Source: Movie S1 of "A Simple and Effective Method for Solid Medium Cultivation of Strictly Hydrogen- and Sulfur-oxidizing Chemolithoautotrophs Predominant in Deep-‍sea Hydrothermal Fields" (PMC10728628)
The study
The authors grow laboratory strains of hydrogen- and sulfur-oxidizing bacteria from deep-sea hydrothermal vents on solid media in gas-filled pouch bags, varying gelling agent, sterilization method and gas mixture. They also plate a vent chimney sample.

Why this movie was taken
It is a time-lapse of the laboratory strains spotted on divided Petri dishes, with no dye or reporter. Rows: (a) Sulfurimonas autotrophica OK10, 25°C; (b) Sulfurovum sp. NBC37-1, 33°C; (c) Nitratiruptor sp. SB155-2 (labelled SB1), 55°C; (d) Persephonella hydrogeniphila 29W, 55°C. Columns, following the matching figure: 20, 50 and 75% CO2, the rest H2 (labels: no suffix, +CO2, +CO2-2). In each dish: upper left agar-autoclaved, upper right agar-filtered, lower left gellan gum-autoclaved, lower right gellan gum-filtered. Each grid row is one inoculum (10 to 10^4 cells per spot, marked at right), with four replicates. Images were taken every 12 or 24 h. The printed clock starts at 0 h and ends at 276 h (a, b) or 252 h (c, d). No scale bar.

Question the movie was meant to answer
Do gelling agent, sterilization method and CO2 level affect whether, when and from what inoculum each strain grows?

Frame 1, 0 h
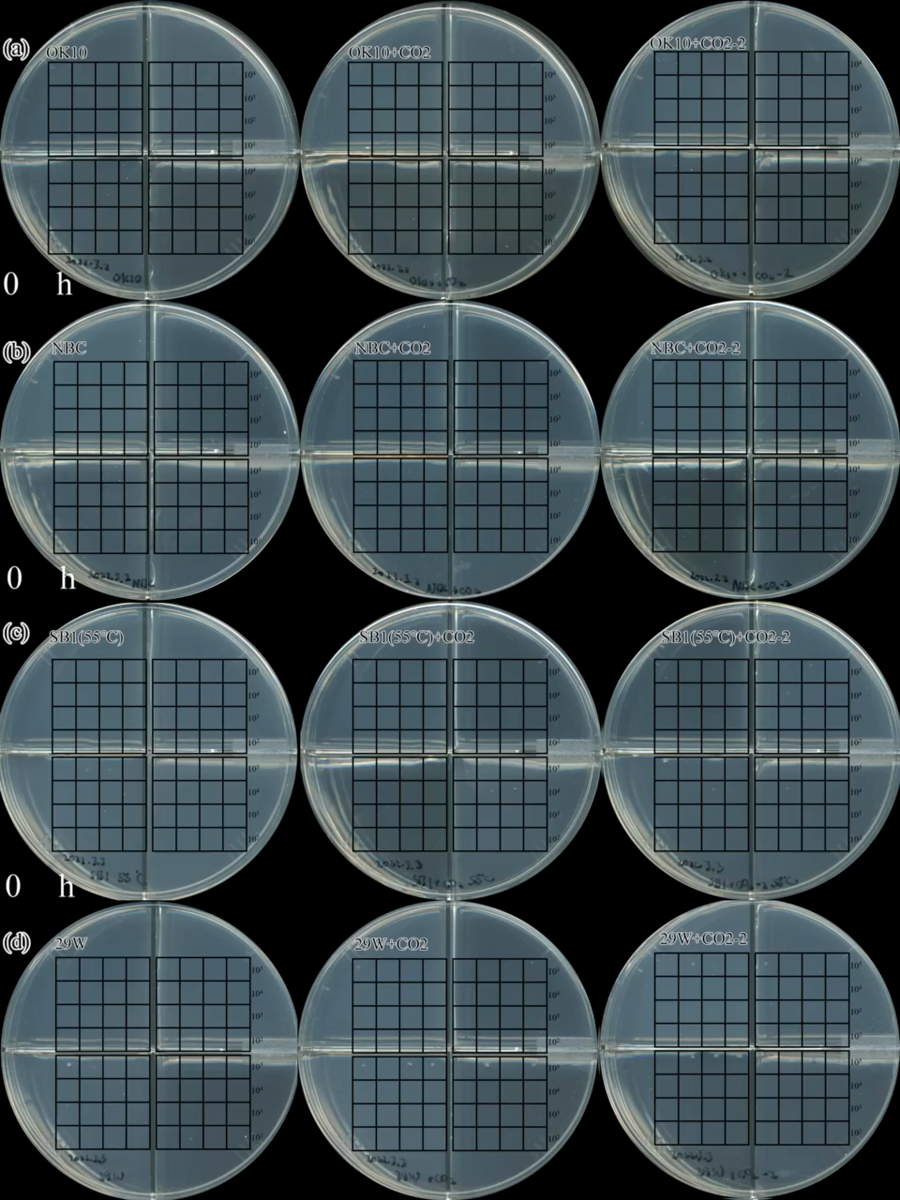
Four chemolithoautotrophs sit here as spotted cells that have not yet built visible colonies. *Sulfurimonas*, *Sulfurovum* and *Nitratiruptor* are Campylobacterota, and *Persephonella* belongs to the Aquificota. From other work, such bacteria draw electrons from hydrogen or reduced sulfur, pass them to acceptors such as nitrate, sulfur or low oxygen, and fix CO2 through the reductive TCA cycle. H2 is therefore a potential fuel in the pouches for most of them, but *Sulfurimonas autotrophica* OK10 is described as oxidizing only sulfur compounds, with oxygen, and not H2 (PMC3035374). CO2 is the carbon source, so raising it from 20 to 75% also lowers H2 and probably acidifies the medium. Agar and gellan gum supply a moist surface but could also bring inhibitors. Autoclaving agar together with phosphate generates reactive oxygen that suppresses sensitive bacteria (PMC7104283), which is probably why filtration is compared.

The inoculum ladder asks whether a few cells can found a colony or only a crowd can, perhaps by detoxifying its surroundings together. It runs from 10^4 to 10 cells for *Sulfurimonas* and *Sulfurovum*, but from 10^5 to 100 for the two thermophiles.

At 0 h the grid squares are essentially clear in all twelve dishes. Without dye, only dense cell mass scatters enough light to show, and even 10^5 cells would be too thin a film. A few faint pale points on gellan in the *Persephonella* and 20% *Nitratiruptor* dishes are more likely inoculum residue or gel flaws than growth. Blank squares do not yet separate living, lagging and dead cells.

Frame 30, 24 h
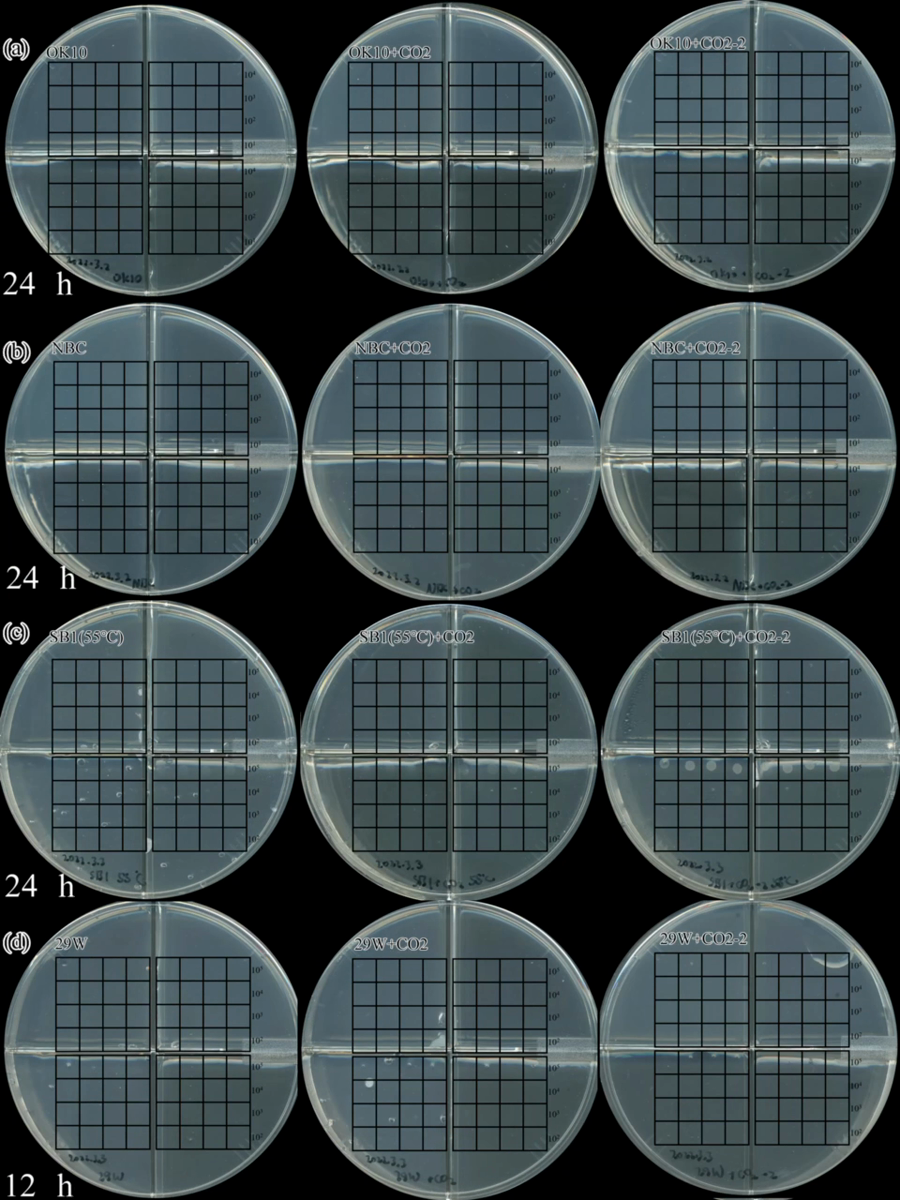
*Nitratiruptor* gives the first likely sign of growth, and it does so within 12 h: its clock already reads 24 h, but the photographs are still the 12 h set. At 75% CO2, pale discs fill the densest squares, 10^5 cells each, in the autoclaved gellan quadrant, with similar marks in filtered gellan and only a trace on filtered gellan at 50%. Discs this uniform probably mark the footprint of each drop, where many cells divide into a thin shared lawn that scatters light. At a doubling time of about two hours, 10^5 cells could reach several million in 12 h.

Lower inocula and agar remain clear, so the cells may need density, a gentler gel, or simply more time. Marks left by the drops on the gellan remain an alternative, although these squares were clear at 0 h; thickening would favour growth. Irregular pale specks in the 20% CO2 dish, some outside the grid, look more like moisture or gel damage.

*Sulfurimonas* and *Sulfurovum* show no visible growth by 12 h, consistent with lag or slower division at 25–33°C. *Persephonella*, also at 12 h, shows isolated spots without a consistent replicate pattern.

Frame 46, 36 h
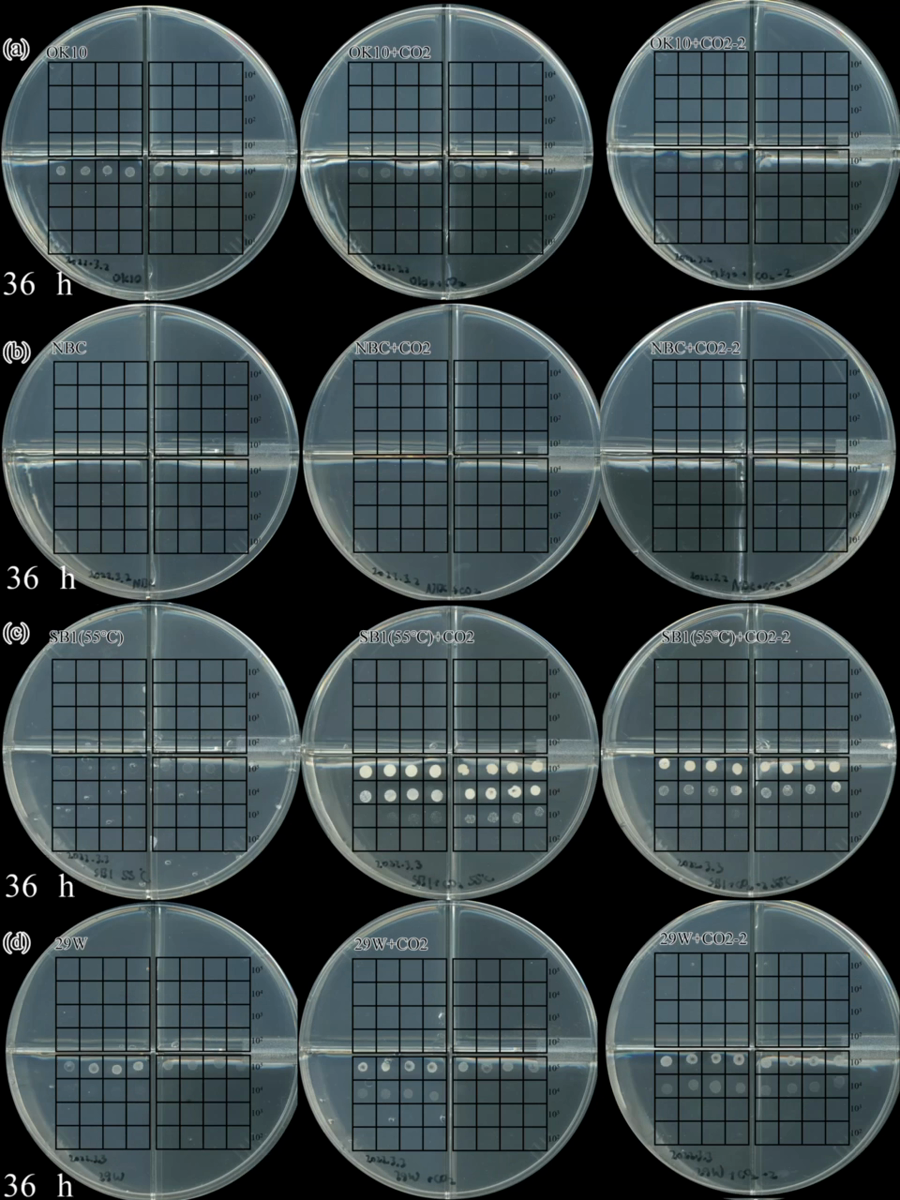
*Nitratiruptor* is now dividing exponentially on both gellan preparations at 50 and 75% CO2. Its densest spots thickened into opaque lawns by 24 h; by 36 h the next dilution has become denser and, mainly on filtered gellan at 50% CO2, a third is emerging. There, each tenfold dilution lags about 12 h, implying roughly 3.6 h per doubling. This sequence favours dilution simply delaying visibility over a strict crowd requirement. At 20% the densest gellan spots carry only faint discs and rims, absent at 0 h and present by 24 h, which have not thickened since. The cells there may have divided a few times and stopped, though dried drop residue could look similar.

*Persephonella* forms gellan lawns at all three CO2 levels, reaching the second dilution at 50 and 75%. *Sulfurimonas* shows the opposite preference, strongest at 20%, perhaps because it is more sensitive to acidification; a need for H2 is less likely, since this strain is described as not using it (PMC3035374). *Sulfurovum* remains invisible.

Agar stays clear even when filtered, so co-autoclaving alone cannot explain the delay; agar-borne inhibitors are possible.

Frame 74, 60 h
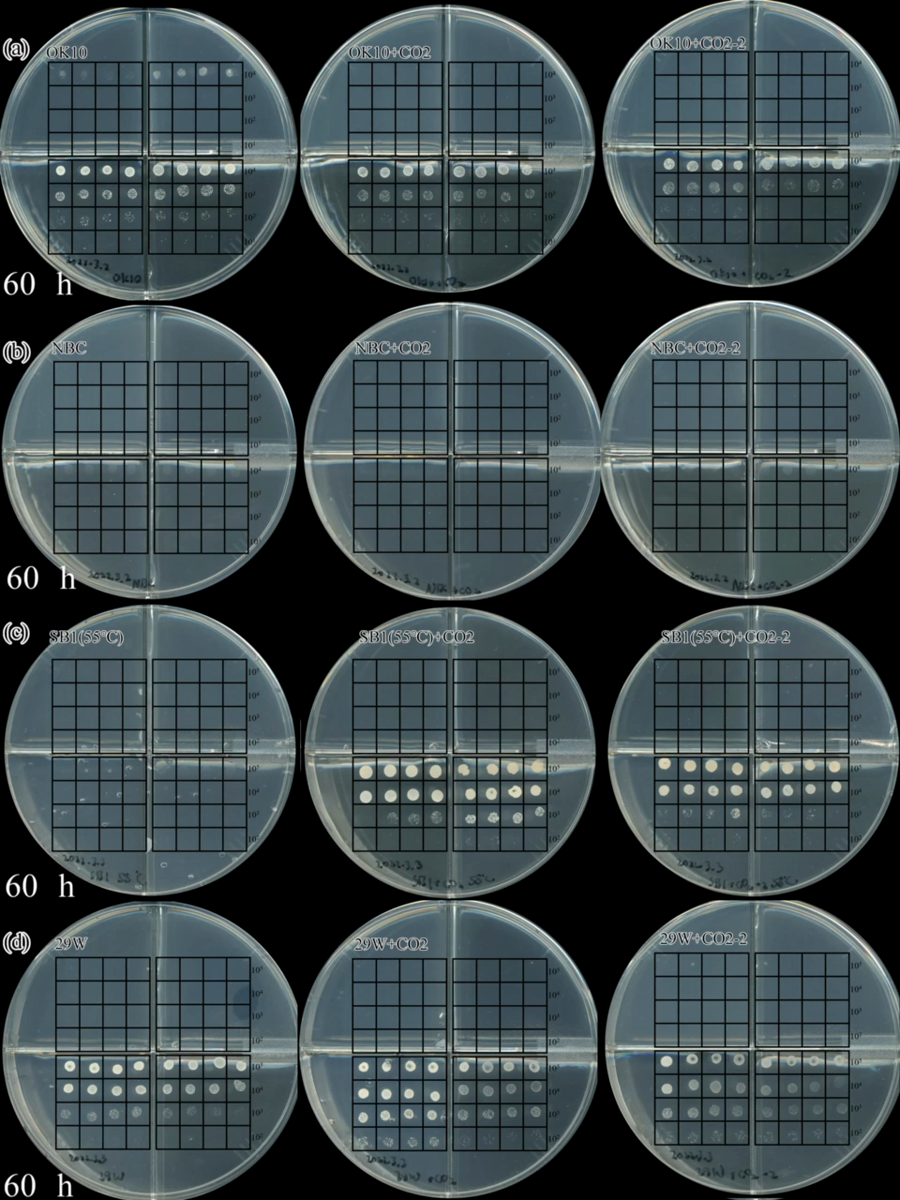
*Sulfurimonas* now founds colonies on agar as well as gellan, so agar delays it rather than blocking it. At 20% CO2, its densest agar spots emerge between 48 and 60 h, about a day behind gellan. They are clearer on filtered than autoclaved agar, consistent with heat-generated inhibitors such as peroxide, perhaps adding to agar's own effect. On gellan, the second dilution is grainy and a third shows separate points, as expected if individual cells found colonies. The 50 and 75% dishes are catching up, so on gellan high CO2 mainly lengthens the delay.

*Persephonella* advances furthest at 50% CO2, with three dilutions visible and a faint fourth. Its lawns are denser on autoclaved than filtered gellan, so autoclaving is not universally harmful; on filtered gellan at 75% the second dilution has even paled since 48 h.

*Nitratiruptor*'s densest lawns barely expand and look mature, probably limited by diffusion or local nutrients, while its third dilution fills in at 50 and 75%. At 20% the faint films seen at 36 h have paled instead of thickening, so any early division there seems to have failed. *Sulfurovum* shows only very faint discs at its densest inoculum at 20%, not yet clearly growth.

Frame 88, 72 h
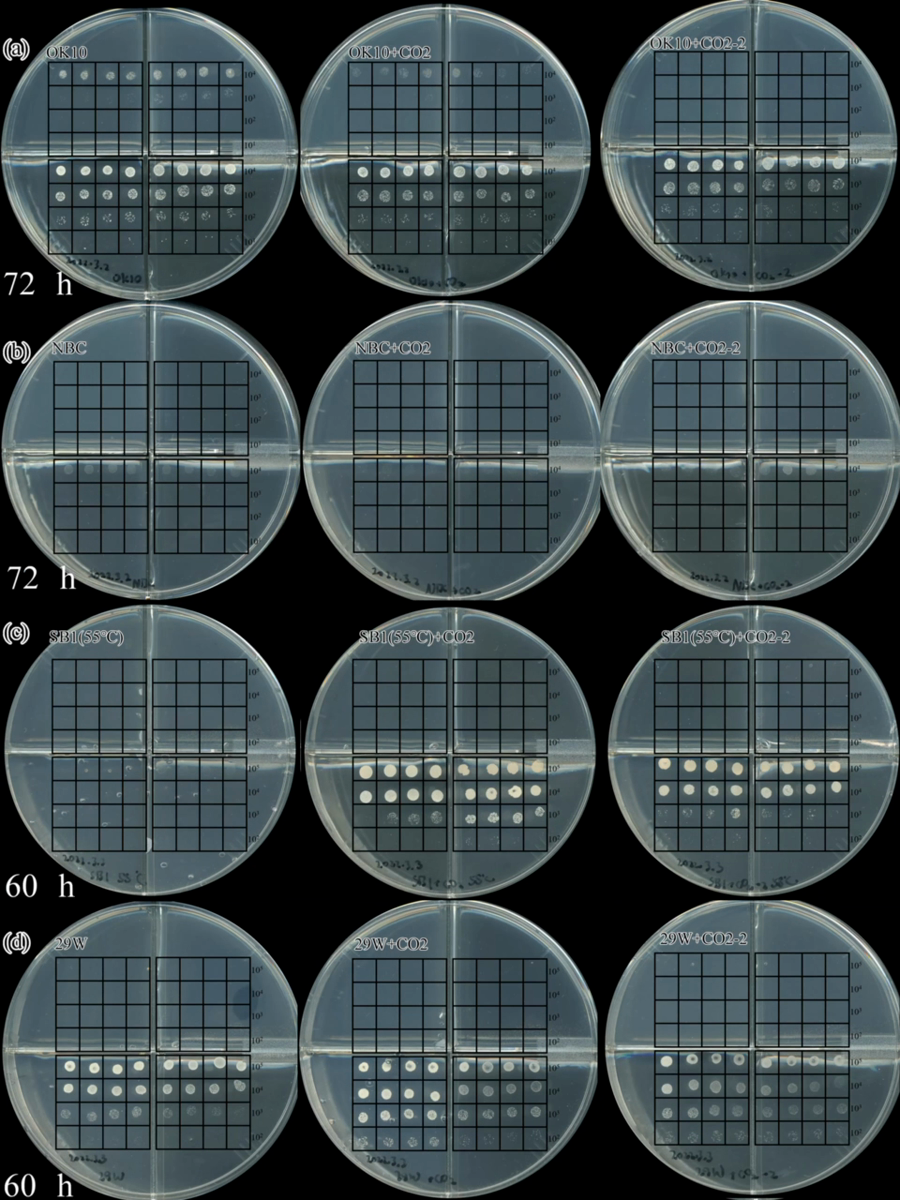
*Sulfurimonas* keeps escaping the agar delay, in an order set by gas and sterilization. At 20% CO2, its densest spots on autoclaved agar now form clear lawns, nearly catching up with filtered agar, where the second dilution is clearer and a few barely visible points mark the third. At 50%, the densest agar spots are only just becoming visible, and at 75% agar remains clear. Autoclaving therefore postpones growth at 20% rather than preventing it, perhaps through a longer lag or early cell death. High CO2 seems to add to the stress of agar.

On gellan, the third dilution resolves into separate points in all three gases, with a few in the fourth, clearest at 20%. This strengthens the case that individual cells, or very few, can found colonies without a crowd.

*Sulfurovum* thickens to faint but real-looking discs in the densest gellan spots, mainly autoclaved at 20% and filtered at 75%. They were barely detectable 12 h earlier, so slow division is the best reading; further thickening would confirm it.

*Nitratiruptor* and *Persephonella* still show their 60 h images, so their sameness says nothing about growth.

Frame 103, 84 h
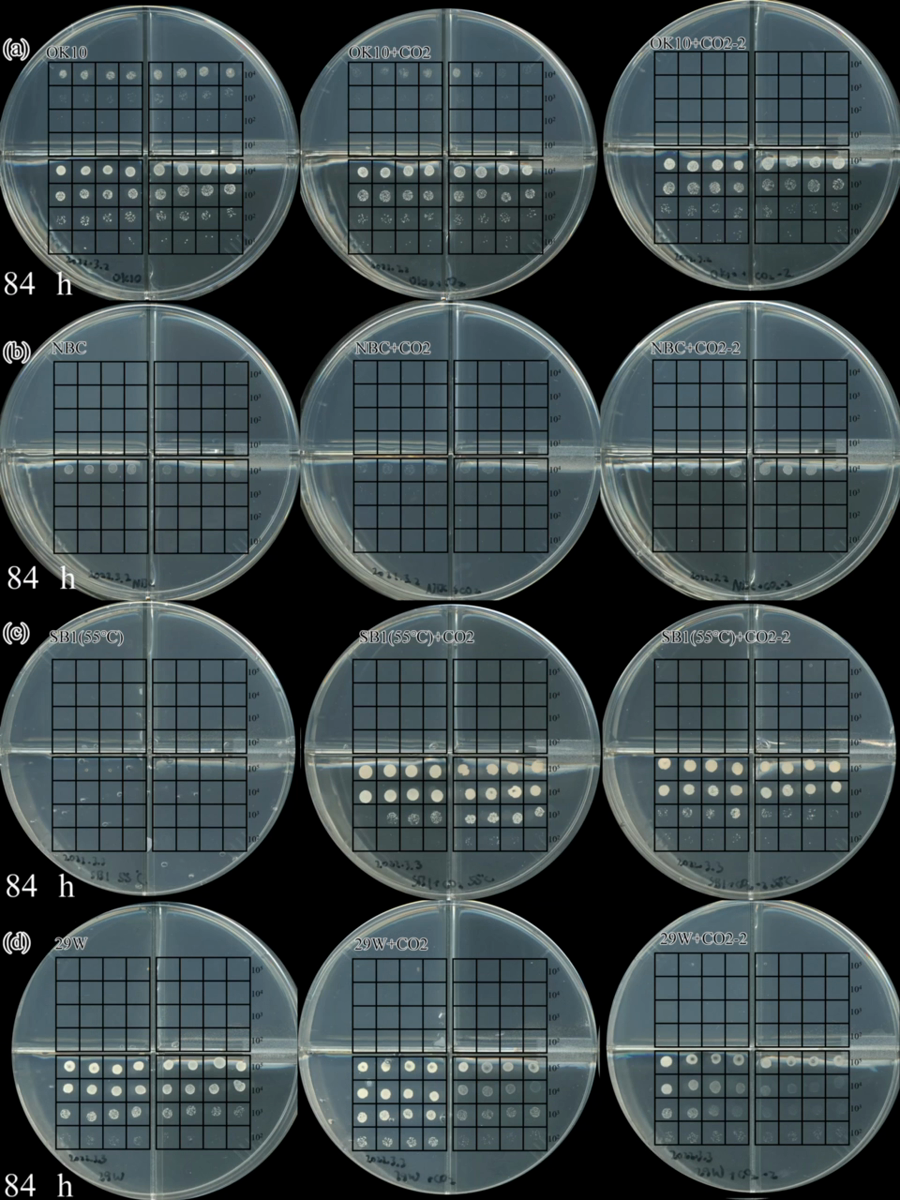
*Persephonella* has begun to lose lawn opacity where CO2 is high. On filtered gellan at 75%, the second and third dilutions scatter less than half as much light as at their peak 24–36 h ago, filtered gellan at 50% is dimming too, and on autoclaved gellan at 75% the replicates on one side fade. Meanwhile its third dilution fills in on autoclaved gellan at 20% and its fourth is clearer at 50%, so the loss is local: cell lysis, wetting of the surface or dissolving sulfur are possible.

*Sulfurovum* is now clearly growing. Its faint gellan discs have thickened at the densest inoculum, most evenly on autoclaved gellan at 20% CO2 and filtered gellan at 75%, with weaker discs on the other preparation and, barely, at 50%. This supports cell division over drop residue. The next dilution is still essentially blank, so doubling is probably slower than about 3.6 h, or sparse cells fare worse. Agar stays clear.

*Sulfurimonas* gains points in the fourth gellan dilution and, at 20%, separate points in the third on both agars, so sparse cells also overcome agar. Agar at 75% is still blank.

*Nitratiruptor*'s two densest dilutions are unchanged since 60 h at 50 and 75%, a plateau, while its third thickens and separate points mark the fourth. At 20% the early films have almost gone.

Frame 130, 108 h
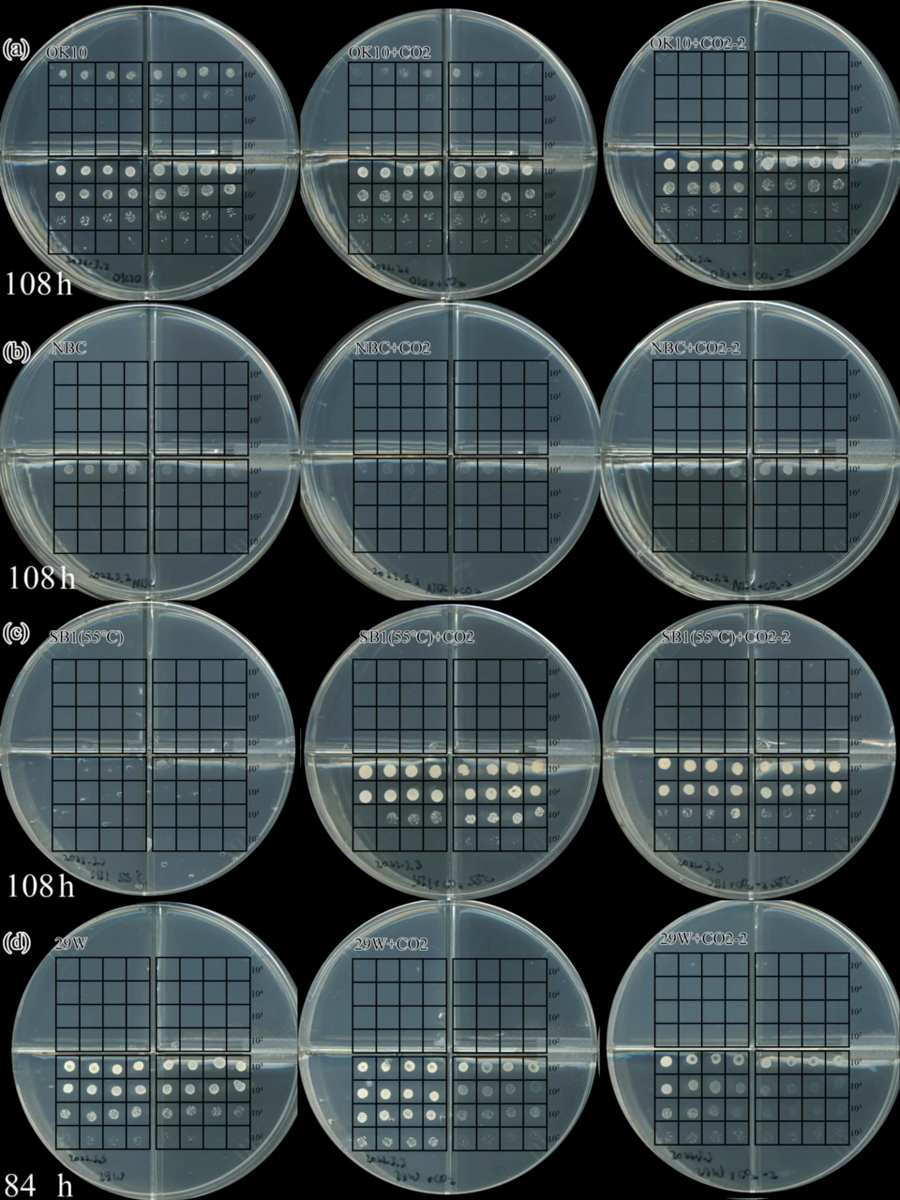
None of the four bacteria shows new growth here, but this cannot be read as a 24 h arrest. *Sulfurimonas*, *Sulfurovum* and *Nitratiruptor* are now labelled 108 h, yet every lawn, isolated colony and stray speck matches the 84 h view. Their 84 h photographs have probably been carried over under the new label, and *Persephonella* is still labelled 84 h.

*Sulfurovum* makes the best case for this reading. Its faint gellan lawns were thickening at the last real comparison, and a young population with substrate left would be unlikely to stop completely in step with every other colony. The apparent standstill therefore adds nothing to the evidence for *Nitratiruptor*'s plateau or its failure at 20% CO2. It also does not show that *Sulfurovum*'s blank second dilution, or *Sulfurimonas*'s blank agar at 75%, is inhibited rather than slow.

